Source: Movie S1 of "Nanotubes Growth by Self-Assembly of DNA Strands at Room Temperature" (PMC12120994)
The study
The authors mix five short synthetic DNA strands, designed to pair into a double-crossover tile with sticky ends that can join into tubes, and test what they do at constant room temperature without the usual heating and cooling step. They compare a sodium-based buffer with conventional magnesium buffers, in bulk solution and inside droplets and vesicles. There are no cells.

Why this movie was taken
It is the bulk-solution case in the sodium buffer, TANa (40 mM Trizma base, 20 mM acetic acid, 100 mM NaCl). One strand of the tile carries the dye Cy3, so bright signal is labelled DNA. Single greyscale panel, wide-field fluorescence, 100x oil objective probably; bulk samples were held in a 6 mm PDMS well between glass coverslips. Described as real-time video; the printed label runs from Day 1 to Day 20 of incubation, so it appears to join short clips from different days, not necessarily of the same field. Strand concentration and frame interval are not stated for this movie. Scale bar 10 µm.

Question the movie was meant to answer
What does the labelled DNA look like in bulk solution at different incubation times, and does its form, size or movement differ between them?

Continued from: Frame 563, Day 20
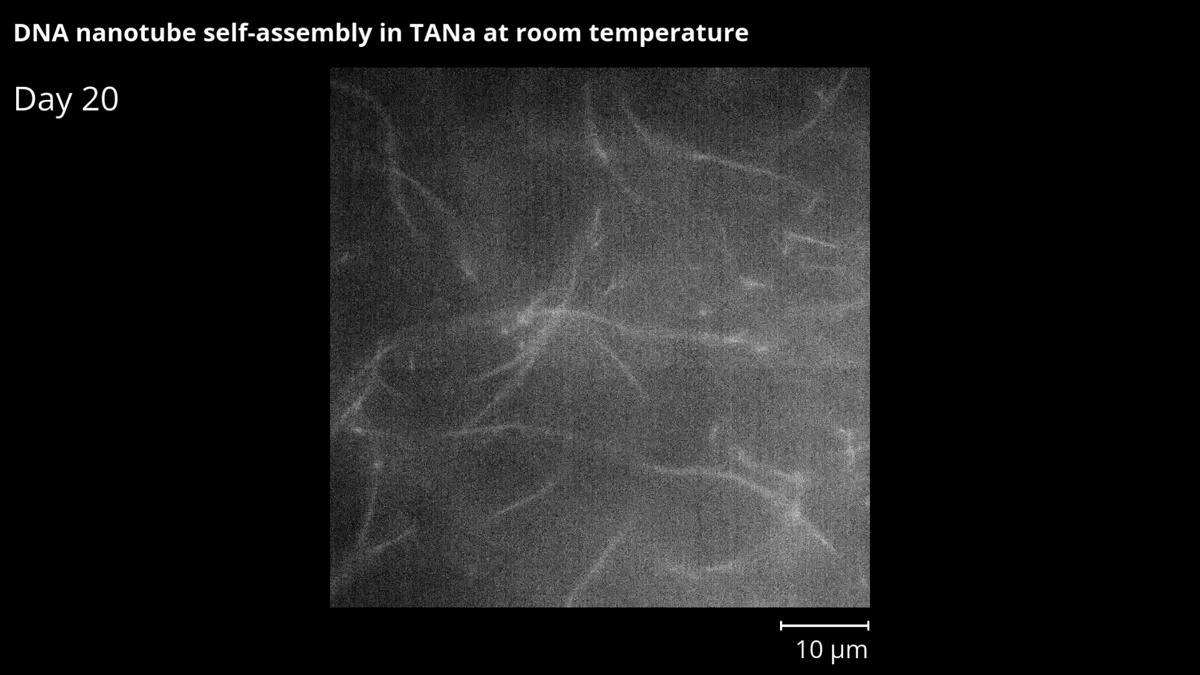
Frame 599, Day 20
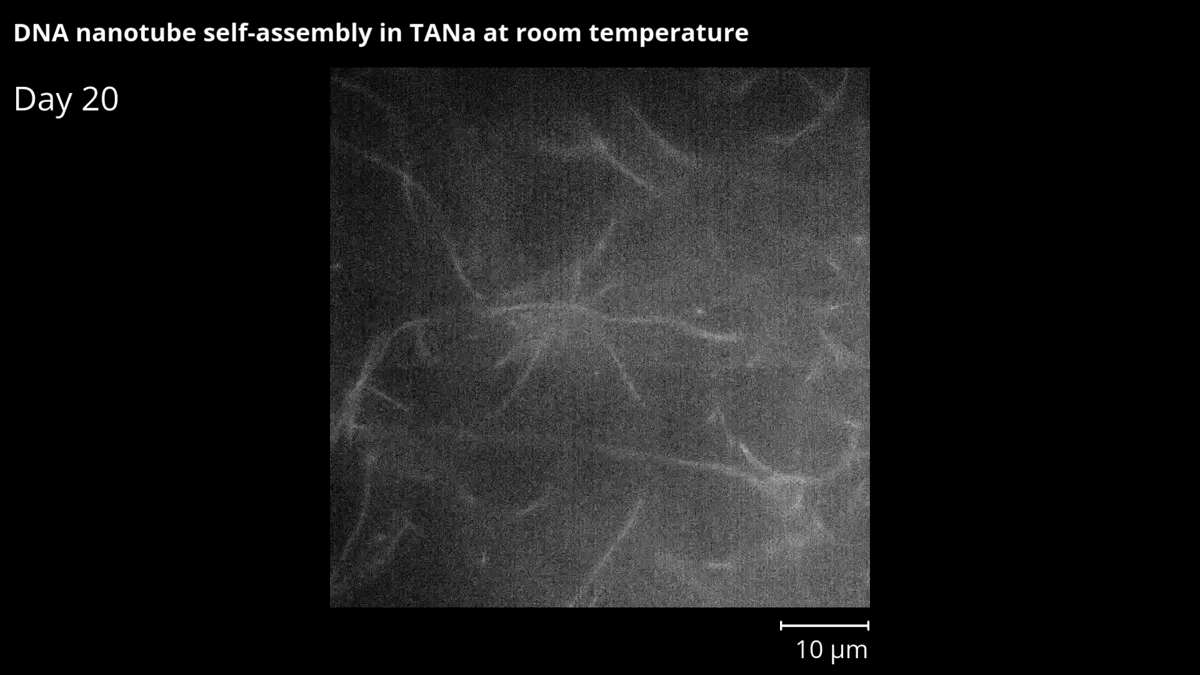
Thermal bending continues, and the loose Day 20 network keeps its main contacts while different parts enter and leave focus. The upper-left tube lengthens in view until it nearly meets the left part of the central crossing, giving a path of roughly 25 µm; attachment is plausible, but overlap in depth remains possible. The crossing near its upper part keeps its arms, favouring a lasting contact there.

The central filament's rod on the right keeps its alignment while the stretch before it dims, then both sharpen into one smooth curve, strengthening the case for end-to-end joining on that side. On the left, however, the link toward the left-edge cluster dims to haze, so the 54 µm path can no longer be followed as one tube. The lower filament straightens, and a faint line now bridges its middle, so continuity over about 50 µm looks likelier.

At that filament's right, the node survives while its arms rearrange: one becomes a curved arm of about 12 µm and another arcs toward the right edge. The tail swings downward and blurs, so I now favour a separate tube on a flexible joint over the filament simply continuing. The upper-right path shortens in view to roughly 10 µm, probably by tilting out of focus, since its far end fades gradually.

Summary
The DNA strands are designed to pair into tiles whose sticky ends join into tubes. Sodium presumably screens their backbone repulsion enough for assembly at room temperature, while leaving pairing loose enough to rearrange, as shown for other DNA nanostructures in this buffer (PMC10656289). Tubes already existed at Day 1, so the movie does not show nucleation. They were mostly a few micrometres long, up to about 13 µm, and tumbled and bent by thermal motion; many bright spots opened into short rods, revealing tubes seen nearly end-on. Day 3 looked similar apart from one flexible path of 33-35 µm. At Day 10 about twice as many tubes were in focus, with one path of about 36 µm among abundant short rods and spots. By Day 20 long tubes shared lasting nodes in a loose network, with two possible paths of 50-54 µm, both incomplete in places. No joining or tile addition was caught: within each day, lengths changed mainly as tubes tilted through focus. Tubes of this kind in magnesium were measured to grow at only about 0.1 tile layer per second on average, and they also joined end to end (PMC5645730), so growth by tile addition would be hard to see in short clips. Growth is therefore inferred between days, probably from tile addition and end-to-end joining.

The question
The movie answers partly. Most of the population changes little from Day 1 to Day 3: each frame holds about 26 pieces in focus, roughly two of them over 10 µm, and the single long Day 3 path is the exception. Day 10 has about 52 pieces, roughly seven over 10 µm. Day 20 has about 20, but its image is noisier; with the noise made equal, Day 20 shows about twice the total length of Day 10, and about half as many pieces under 3 µm. Thus tubes become more numerous by Day 10 and longer by Day 20, though faint stretches and overlaps make the longest lengths uncertain. Movement persists at every age. The pattern of tubes loses its resemblance to itself at similar rates, perhaps slightly more slowly at Days 10 and 20, as longer, connected tubes would; diffusion of single tubes was not measured. Probably different fields, shallow focus and one field per day prevent growth rates. In the paper's companion movie in magnesium, the strands at Day 10 form irregular clumps with no clear filaments, which suggests that the buffer matters, but that too is one field.

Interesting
Nodes are not confined to old samples. The upper-right structure at Day 1 and the upper-right hub at Day 10 each held several arms through their clips, as did the central crossing, the upper-left crossing and the lower filament's right-hand node at Day 20. They could be lattice-defect branches, sticky-end contacts or entanglement. I am moderately sure they last, but unsure of their cause; other contacts, such as the arm of the long Day 10 filament, opened gaps when followed. Two-colour tubes, super-resolution or AFM, and blocking strands for the sticky ends could distinguish these.

Spots and short rods were abundant at Day 10 but fewer at Day 20, while long paths increased. Image noise alone does not explain this, so short tubes may have joined end to end, although field choice, depth and loss of short tubes to the glass remain possible. Mixing preformed tubes of two colours would reveal joining as striped tubes, and many-field length distributions would test the trend.

Some tubes kept sharp corners while moving, including the Day 3 V and the Day 10 left-hand corner. Hinges at defects or imperfect joints are plausible, but I am only moderately sure these are real connections. Fast volumetric tracking could test shared motion, and AFM could show local lattice structure.

